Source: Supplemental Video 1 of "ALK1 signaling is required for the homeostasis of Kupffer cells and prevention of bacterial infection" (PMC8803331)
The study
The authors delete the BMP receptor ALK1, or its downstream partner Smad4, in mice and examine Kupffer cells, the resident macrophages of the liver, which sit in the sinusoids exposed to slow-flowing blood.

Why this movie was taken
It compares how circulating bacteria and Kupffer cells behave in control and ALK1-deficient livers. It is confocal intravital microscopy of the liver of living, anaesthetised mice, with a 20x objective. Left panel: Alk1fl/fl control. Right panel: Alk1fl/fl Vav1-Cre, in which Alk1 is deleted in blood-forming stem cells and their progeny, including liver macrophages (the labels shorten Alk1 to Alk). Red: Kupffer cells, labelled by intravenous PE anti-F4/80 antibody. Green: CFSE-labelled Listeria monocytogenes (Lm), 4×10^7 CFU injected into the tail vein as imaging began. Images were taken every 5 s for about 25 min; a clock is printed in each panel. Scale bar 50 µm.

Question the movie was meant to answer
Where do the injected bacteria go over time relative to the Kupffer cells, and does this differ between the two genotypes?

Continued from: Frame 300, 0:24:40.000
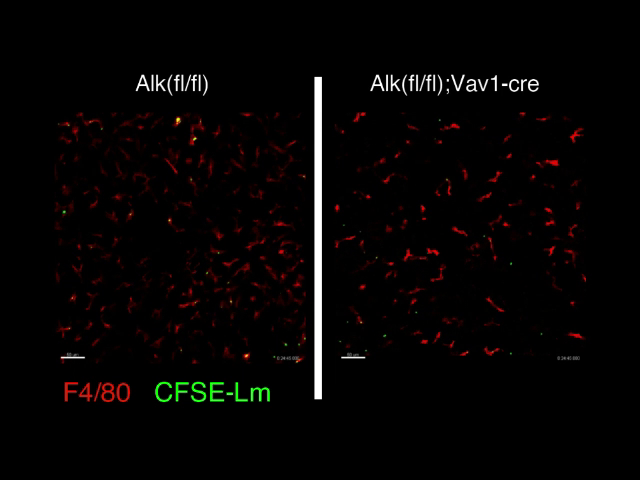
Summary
Kupffer cells sit in liver sinusoids and wait for flow to bring bacteria, which they must tether before engulfing. Neither liver shows bacteria at 0:00, and the ALK1-deficient field already has fewer F4/80-positive profiles (about 75 against 120). Listeria arrive by 0:25–0:50, and up to about 5:00 brief visitors are similarly frequent in both. The control goes from about nine visible bacteria at 2:20 to twenty at 4:30 and about thirty-five by 13:00–15:00, then falls slowly, perhaps partly because the label dims. About two thirds of its held bacteria lie on Kupffer cells. In the ALK1-deficient liver, held bacteria rise only slowly to about fifteen at 24:45, mostly apart from F4/80, but at least five Kupffer cells hold one for minutes: a loop-shaped cell from 5:35, two near the field's edge from about 6:50 and 13:55, and two more from about 17:30–17:45. Brief visitors fall in the control from about 26 per minute at 2:30–5:00 to 3–7 after 15:00, but in the ALK1-deficient liver only from about 24 to 15. This fits blood being cleared faster in the control. The macrophages barely move in either liver; they act as fixed traps.

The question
In the control, injected Listeria accumulate mainly on Kupffer cells. Without ALK1, most pass through, and those that stop lie more often in F4/80-poor gaps. Of bacteria first seen on F4/80, about 44% stay at least a minute in the control and about 15% without ALK1; captures per F4/80 profile are about 0.3 and 0.09. Sparser cells alone therefore don't account for the difference. In the study's Smad4 movie, the two fields have nearly equal numbers of F4/80 profiles, yet the deleted liver again keeps far fewer. Brief overlaps in the ALK1-deficient field are no more frequent near macrophages than chance, so they show passing bacteria rather than broken tethers, and bound bacteria mostly stay. The defect is then probably in starting a grip. A receptor explanation is plausible: ALK1 loss removes almost all VSIG4 (CRIg)-positive Kupffer cells in other work (PMC8809252), and CRIg binds C3b or Gram-positive bacteria (PMC8660815). One field per genotype and unmeasured flow limit this, and engulfment is not resolved.

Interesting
1. A few control Kupffer cells become heavily loaded while many neighbours stay empty. One site on a strongly labelled cell gains several-fold CFSE between 5:00 and 10:30. At another cell, a clump sticks beside it at about 6:05 and moves some 10 µm onto its F4/80-positive body, mostly between 10:30 and 16:00. This could mean favoured flow paths, high-receptor cells or uptake. Confidence: high for uneven loading, moderate for uptake. Test: 3D imaging with CRIg staining, flow tracing and a pH-sensitive bacterial label.

2. In the ALK1-deficient liver, several bacteria arrest for many minutes away from F4/80. Endothelium, platelets, neutrophils or poorly labelled macrophages could hold them. Confidence: high for the arrest, low for the holder. Test: label these cells and use a genetic Kupffer cell reporter.

3. Some bacteria creep before holding or disappearing, in both livers. In the ALK1-deficient liver, one stopped at 12:50, crept about 30 µm and settled on a Kupffer cell tip by 17:50; another followed the same path from 20:50. In the control, one crept about 40 µm over eight minutes and was lost. This suggests adhesive bonds that slip under shear and can hand bacteria on to macrophages. Confidence: moderate to high for the movement, low for the bond. Test: faster imaging with measured flow, and CRIg or complement blockade.

